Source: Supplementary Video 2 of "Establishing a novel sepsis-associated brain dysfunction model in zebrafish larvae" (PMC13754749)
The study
The authors inject lipopolysaccharide (LPS, a bacterial component) into the peritoneal cavity of zebrafish larvae at 5 days post-fertilization to model sepsis, and examine the intestine and brain 24 h later.

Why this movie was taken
It is one of four recordings of intestinal peristalsis in typical larvae: control, and LPS at 0.5, 1 and 2 μg/mg body weight. This one is the lowest of the three LPS doses. The larva is live, 6 days post-fertilization, and was kept in 50 ng/mL Nile Red for 24 h after injection. Nile Red was used for separate fluorescence imaging of the intestine; this movie appears to be ordinary transmitted-light colour video, with no fluorescence evident in the frames seen. Single panel, one larva. No clock or scale bar; frame interval and playback speed are not stated. Many frames are repeats (about 437 distinct of 1310).

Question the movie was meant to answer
Does the intestine move in this larva, and if so where, in which direction and how often?

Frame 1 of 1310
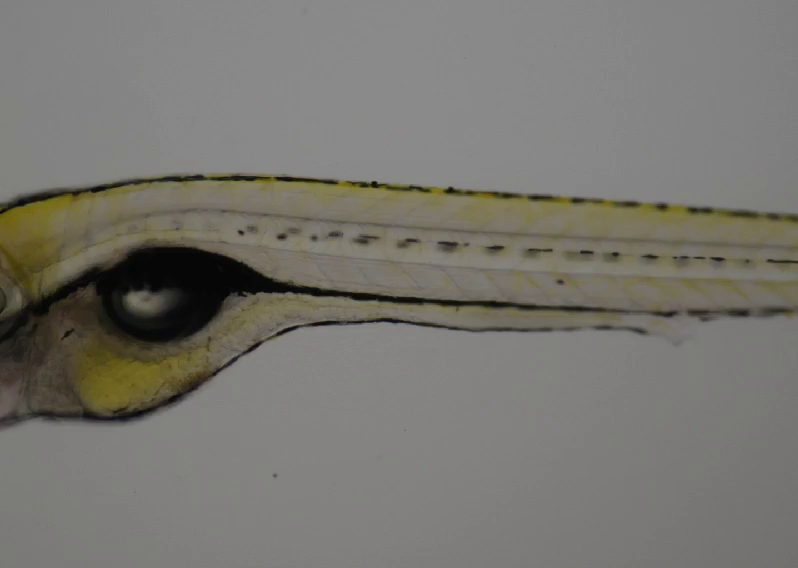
The intestine of this 6-day larva is a single tube running from the wide bulb beneath the gas-filled swim bladder, through a narrower mid-intestine below the trunk muscle, to the vent, where the ventral pigment line ends. Its epithelium absorbs nutrients and holds back microbes, while the surrounding smooth muscle mixes and moves the contents. In healthy larvae of this age, enteric neurons and pacemaker-like interstitial cells coordinate that muscle. Waves typically start near the bulb–mid-intestine boundary, travelling headward over the bulb and tailward toward the vent.

The experiment asks whether this pattern persists a day after the lowest LPS dose. Inflammation can suppress gut motility in other animals by acting on muscle and enteric neurons, so slower, weaker or disordered waves are plausible here.

At this moment the gut is continuous and shows no gross ballooning: the bulb region tapers smoothly into a slender posterior tube. Faint fold-like texture behind and below the swim bladder probably marks the epithelial lining. The strongly tinted mass at the front of the belly could be residual yolk, liver or bulb contents; transmitted light alone does not settle this. The inflated swim bladder and clear trunk muscle argue against gross collapse, but one frame cannot show whether the gut is contracting.

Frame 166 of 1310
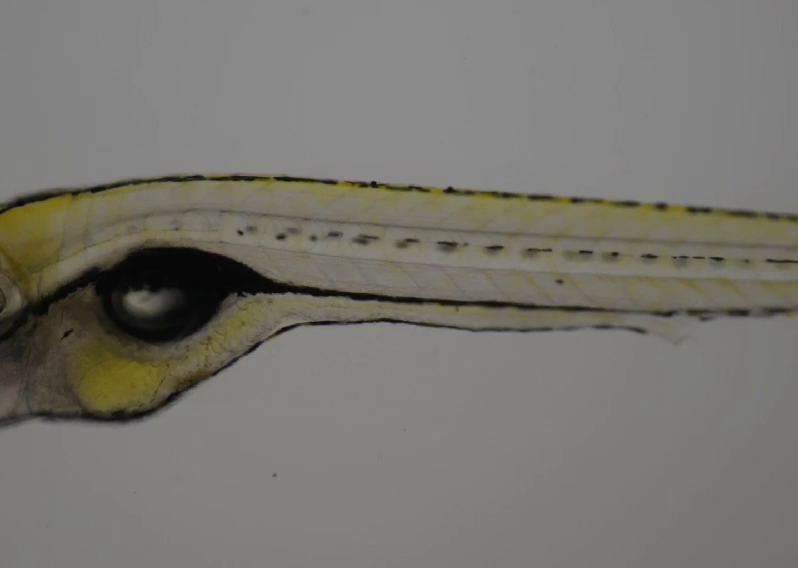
The bulb is contracting in waves that travel headward. At frame 1 a pale, narrowed stretch already lies under the rear of the swim bladder; by frame 166 it has moved beneath the swim bladder's middle, compacting the tinted mass ahead of it. From about frame 90 a second pale stretch appears where the bulb tapers into the mid-intestine and follows it headward, leaving a tinted pocket between the two. The ventral outline draws in with each pale stretch while the swim bladder and trunk muscle stay in place, so the gut itself is moving.

Circular smooth muscle probably narrows the lumen and displaces tinted fluid, leaving pale folded wall. The mass changing with the wave makes bulb contents more likely than yolk or liver. Headward waves predominated in the front gut of healthy larvae shown elsewhere (PMC11611181), so this pattern persists here at the lowest LPS dose.

The mid-intestine shows only a faint paler stretch, with a slight ventral bulge ahead of it, creeping toward the vent.

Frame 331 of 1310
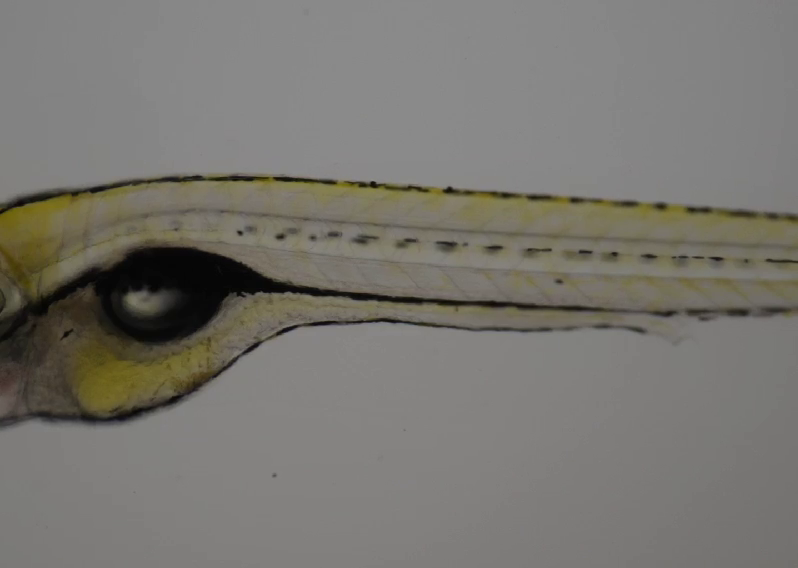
The second constriction is carrying the tinted pocket headward until it rejoins the front pool. The first pale stretch keeps moving forward and fades against the pool by about frame 331. Behind it the pocket advances from just behind the swim bladder, near frame 166, to beneath it by frame 316, so the contents look continuous again. The gut just behind the swim bladder pales from about frame 170 to 300 because the second constriction is passing through it, not because it is relaxing.

What looks like the pool spreading rearward is therefore mainly the pocket arriving from behind. Its movement strengthens the case for fluid in the bulb lumen, since yolk or liver would not shift this way. Contraction behind the pocket and reopened lumen ahead of it would push fluid headward, although some probably slips back past an incompletely closed wall.

In the mid-intestine the faint pale stretch continues slowly toward the vent, about halfway along by frame 300, so weak tailward movement accompanies the headward waves in the bulb.

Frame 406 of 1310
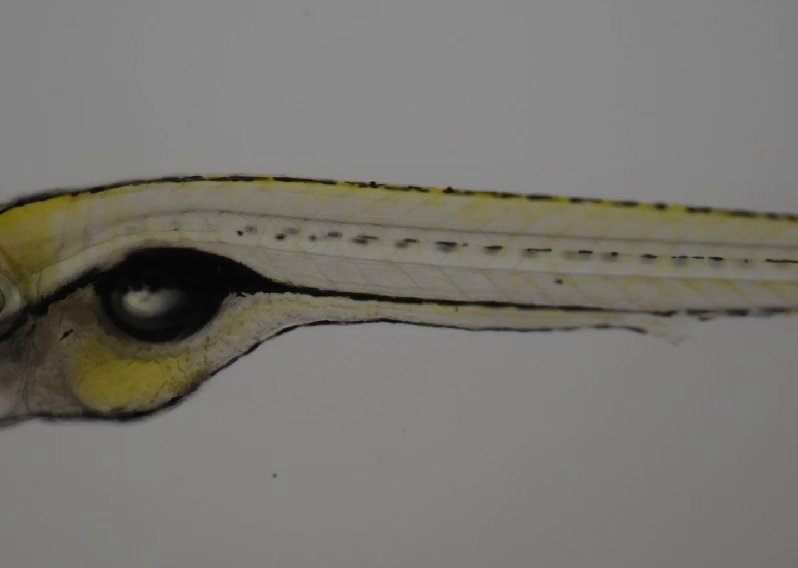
The second constriction now reaches the bulb under the swim bladder and begins to gather the contents in front of it. At frame 331 it lies near the swim bladder's rear edge; by frame 406 it is a little further forward, and the rear edge of the tinted contents has been drawn headward, leaving pale folded wall. The gathering is therefore the same wave that emptied the gut behind the swim bladder earlier, arriving further forward.

Circular muscle probably tightens segment by segment toward the head, pressing fluid against the absorptive epithelium of the front bulb. Fold movement agrees: the wall is tugged headward as the wave arrives and slides back after it passes. Direction can thus be read, although closure of the lumen cannot be seen from one side.

The previous constriction passed the same rear part of the swim bladder near frame 49 and this one near frame 418, extrapolating its steady advance, so waves follow each other by roughly 370 frames. In the mid-intestine the faint pale stretch is still moving tailward, past the midpoint to the vent.

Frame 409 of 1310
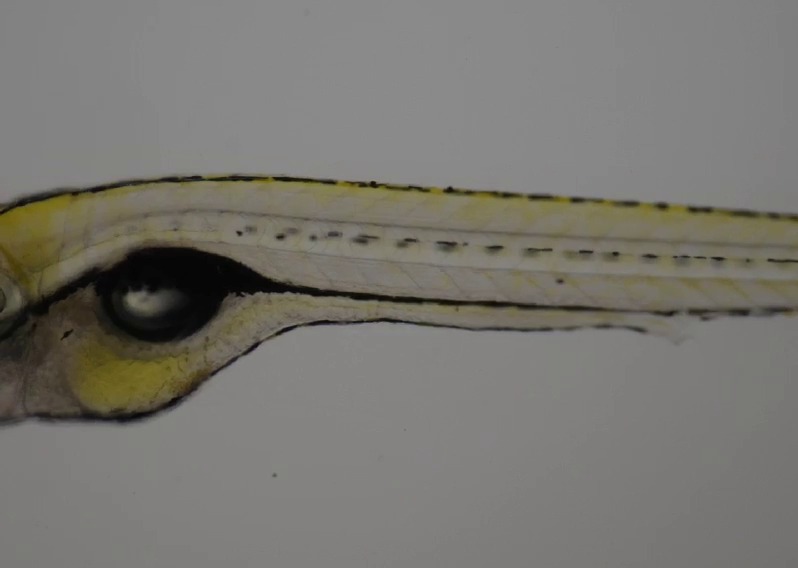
The bulb shows no clear change over these three frames. The constriction still lies under the rear of the swim bladder, with the tinted contents gathered ahead of it and pale folded wall marking its position.

This is not evidence of a held contraction. The wave advances headward so slowly that one short step would not visibly shift it, and the contents have had no time to flow back. Whether muscle here is holding tone or still shortening cannot be told from the pair. The mid-intestine also looks unchanged, as expected for its even fainter tailward movement, so the interval adds nothing to direction or frequency.

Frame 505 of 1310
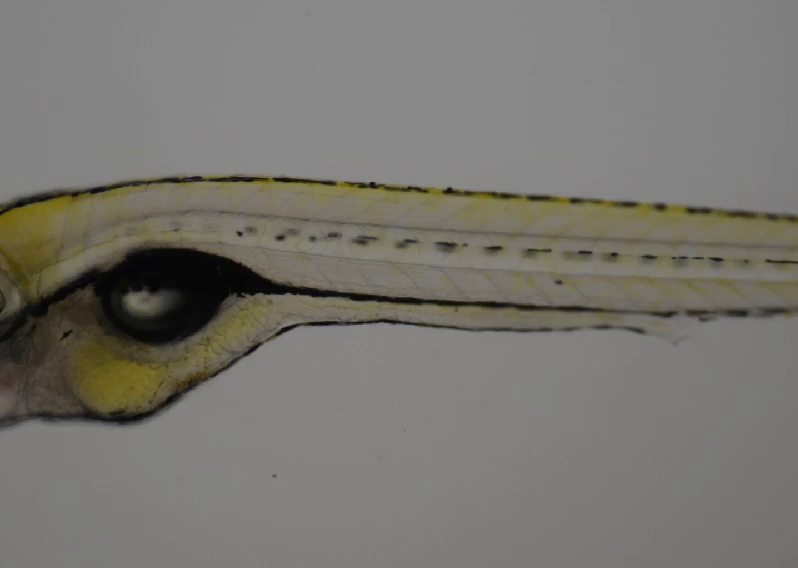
The second constriction moves on beneath the swim bladder, and a third starts behind it, so the bulb again holds a tinted pocket between two waves. The pale stretch advances from the swim bladder's rear part at frame 409 to below its middle by frame 490, compacting the front pool. Near frame 457 a new pale stretch appears where the bulb tapers into the mid-intestine, about 370 frames after the last one began there, and by frame 505 it is moving headward. Between them the gut just behind the swim bladder has become strongly tinted.

The rear tint probably marks lumen reopening in the wake of the first wave and refilling, partly with fluid that slips back past an incompletely closed ring. The pocket is then trapped when the next wave begins. Some contents may thus move both ways, which favours mixing, but both constrictions travel headward.

The same arrangement was present at frame 166, so it recurs. The faint pale stretch in the mid-intestine is now about three-quarters of the way to the vent, still moving tailward.

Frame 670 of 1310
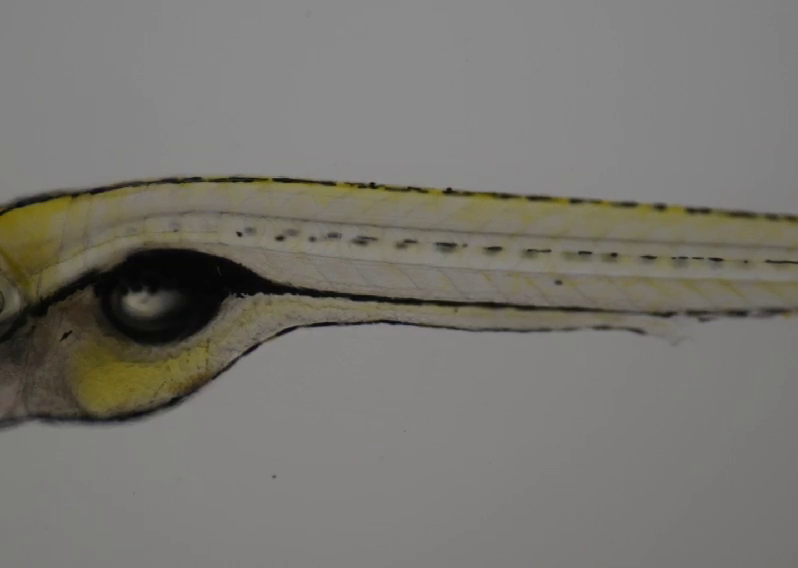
The third constriction drives its pocket headward into the front pool, completing another wave cycle in the bulb. From about frame 520 the gut behind the swim bladder pales as this constriction enters it, while the tinted pocket shifts forward beneath the swim bladder. The preceding pale stretch moves into the front bulb and fades near frame 610, and by frame 670 pocket and pool are nearly continuous. The new constriction then lies under the swim bladder's rear edge, where the previous one was near frame 331.

This is not simple relaxation: muscle reopens in front while contracting further back. The rear tint fades because its fluid is displaced headward, so its failure to appear nearer the vent is expected, though diluted fluid could leak tailward unseen.

Successive constrictions pass the same places about 340–370 frames apart. Headward mixing waves thus persist in this larva. In the mid-intestine the faint pale stretch approaches the rear gut and its progress is hard to follow after about frame 600. Without the control any LPS effect remains unjudged.

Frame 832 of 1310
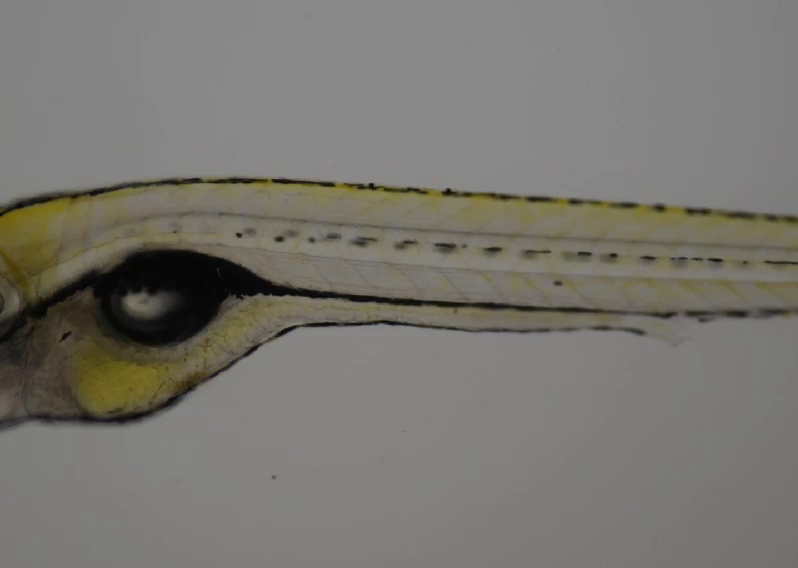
The third constriction sweeps forward beneath the swim bladder and a fourth begins behind it, so the headward rhythm is sustained. The contents are still nearly continuous near frame 700. The constriction then draws their rear edge headward, from under the swim bladder's rear near frame 724 to below its middle by frame 832, leaving a compact front pool and pale folded wall. Behind it the gut regains tint, and near frame 808 a new pale stretch appears at the junction with the mid-intestine.

The front pool gathers before the rear tint peaks because rear gut refills in the wake of the wave, before the next constriction traps the fluid. The order does not mean that the middle bulb contracts first: the same constriction passed behind the swim bladder about 100 frames or more before it reached this point.

Constrictions have now begun at the junction near frames 88, 457 and 808, about 350–370 frames apart, with no sign of slowing. The faint pale stretch in the mid-intestine has come close to the vent by the end of this interval, but no expulsion is visible.

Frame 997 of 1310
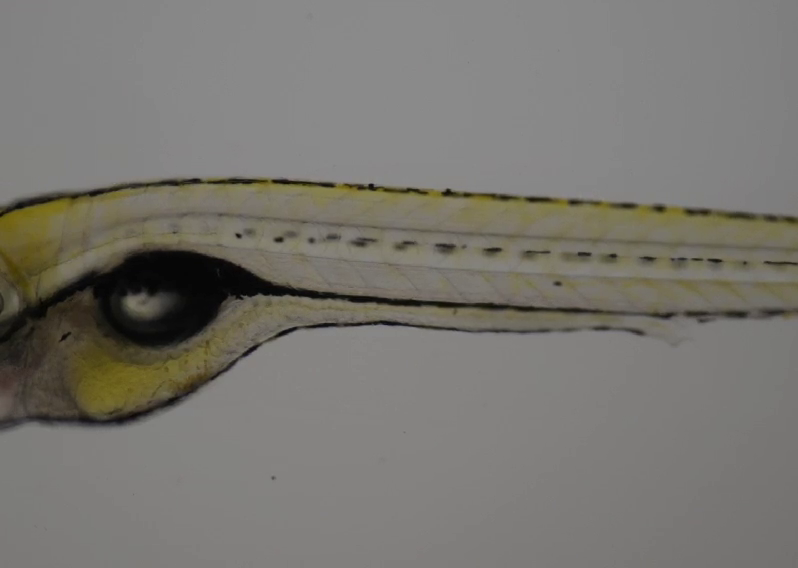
The fourth constriction is pushing another tinted pocket headward to meet the front pool. From about frame 880 the gut just behind the swim bladder pales as the constriction moves through it. The pocket shifts forward beneath the swim bladder over the same interval, while the older pale stretch advances into the front bulb and fades by about frame 982. At frame 997 pool and pocket are nearly continuous again.

Reopening in the middle of the bulb therefore goes together with contraction further back, as a wave passes, rather than with relaxation of the whole bulb. The epithelial folds stay visible throughout, so they are not simply buckles made by the squeeze, though they are tugged to and fro as it passes.

The constriction follows the last by about 350 frames at the same place, a steady spacing. In the mid-intestine a new, faint paler stretch appears near its front end around frame 900 and starts to move tailward. Waves therefore seem to leave the region between bulb and mid-intestine in both directions.

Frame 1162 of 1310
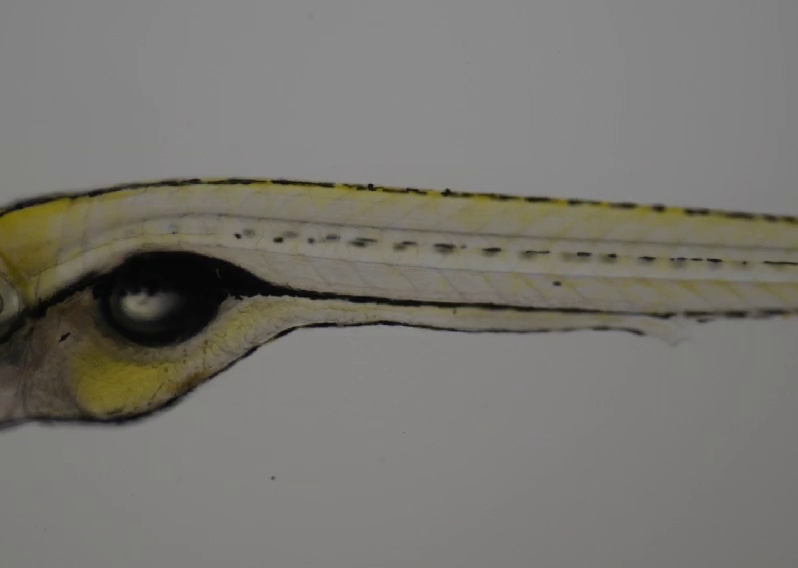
The fourth constriction passes beneath the swim bladder and a fifth begins at the junction with the mid-intestine, so the bulb's rhythm lasts through most of the recording. The contents are nearly continuous until about frame 1052. The constriction then reaches the bulb below the rear of the swim bladder and, by frame 1153, lies near its middle, leaving a compact front pool and pale folded wall. The gut behind regains tint in its wake, and near frame 1135 the next pale stretch appears and closes in from behind.

The rear tint again follows the passage of a headward wave; it does not show activity spreading tailward. The tint swing in the front bulb has become smaller, by about two-fifths since the first cycles, although the constrictions remain clear. Mixing may be making the contents more uniform, or contractions there may be weakening.

Onsets at the junction fall near frames 88, 457, 808 and 1135, about 330–370 frames apart. The second faint pale stretch in the mid-intestine continues tailward, with a slight ventral bulge ahead of it.

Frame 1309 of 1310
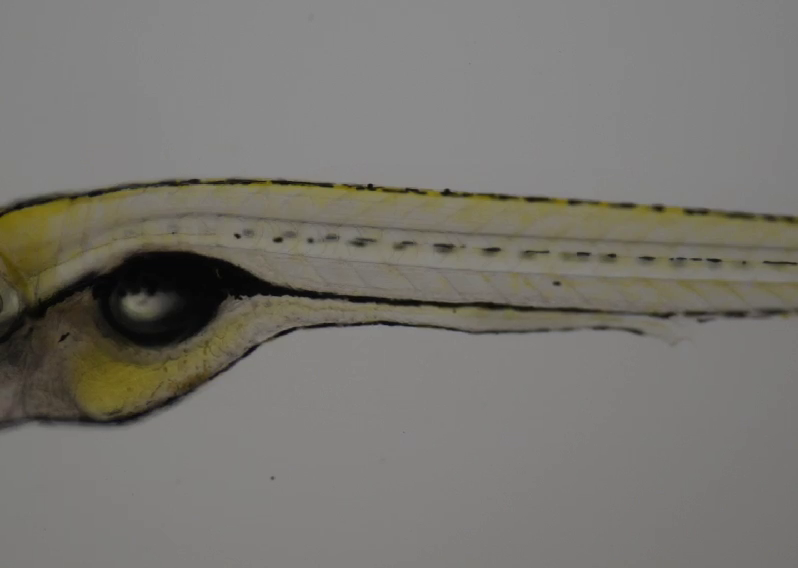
As the recording ends, the fifth constriction drives its tinted pocket headward and the contents begin to rejoin. From about frame 1235 the gut just behind the swim bladder pales as this constriction enters it, while the pocket advances beneath the swim bladder. The previous pale stretch has moved into the front half of the bulb, and tint is again nearly continuous at frame 1309.

Muscle further forward is therefore reopening while muscle behind contracts. Constrictions passed the same point beneath the swim bladder near frames 190, 526, 865 and 1231, about 340–370 frames apart. This is a regular rhythm, although repeated frames and unknown playback speed prevent a true rate.

In the mid-intestine the second faint pale stretch now lies over a third of the way to the vent, with the ventral outline bulging slightly ahead of it. This fits slow tailward transport of clear fluid, with contraction behind a distended pocket. This larva's gut thus shows strong, regular headward waves in the bulb and faint, rarer tailward waves behind it; any LPS effect needs controls.

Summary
The larval gut's front bulb holds fluid against absorptive epithelium, while surrounding smooth muscle mixes it. In this larva the bulb carries a regular train of constrictions, each starting where it tapers into the mid-intestine and travelling headward. A pale, narrowed stretch marks each one, probably where circular muscle has displaced the tinted luminal fluid. It compacts the pool ahead (frames 406 and 505), while the gut behind it regains tint. The next constriction then pushes this pocket headward until it rejoins the pool (frames 331, 670, 997 and 1309).

Constrictions begin near frames 88, 457, 808 and 1135, with one already under way at frame 1. Each takes over 500 frames to reach the front pool, so two are often present at once. The swim bladder and trunk keep their shape with only slight drift, so the gut itself is moving. In the mid-intestine, two much fainter pale stretches move tailward: one from the start to near the vent by about frame 826, another from about frame 900 to the end.

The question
The intestine does move. In the bulb, waves run headward, about one every 350 frames, with four crossing the middle of the bulb in the recording. Compare frames 166, 250 and 331, in which the tinted pocket behind the swim bladder moves forward to the pool. In the mid-intestine, waves run tailward, faintly and about 1,200 frames apart, from a single interval. Frame interval, playback speed and repeated frames prevent a rate per minute. No expulsion at the vent is seen. These directions match earlier work on healthy larvae (PMC7859111, PMC11611181). The companion recording listed first, presumably the control, also shows headward bulb waves, roughly 300–350 file frames apart, but one larva each, with unknown time scales, cannot show whether LPS changed motility.

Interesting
First, waves leave the bulb–mid-intestine region in both directions, but roughly three headward waves pass for each tailward one. The two sides may have separate pacemakers, or most tailward waves may be too weak to see. I am confident of the headward waves and only moderately of the tailward ones, which widen the gut tube by about a twentieth. Calcium imaging of smooth muscle, with and without enteric neuron blockade, would separate pacemaker from neural control.

Second, the gut behind each constriction regains tint although the wave moves headward. Fluid probably slips back past an incompletely closed lumen, which would give mixing without net loss from the bulb. Confidence is high for the pattern and low for the leak. Tracked particles in the lumen, viewed from a second angle, would test it.

Third, the tint swing in the front bulb shrinks by about two-fifths while the rhythm holds. Mixing may be evening out the contents, or contraction there may be weakening. The tinted fluid is probably luminal, but whether it is bile, dye-associated lipid or another secretion is unknown. Longer recordings, dye-free larvae and direct measurement of wall movement would distinguish these.

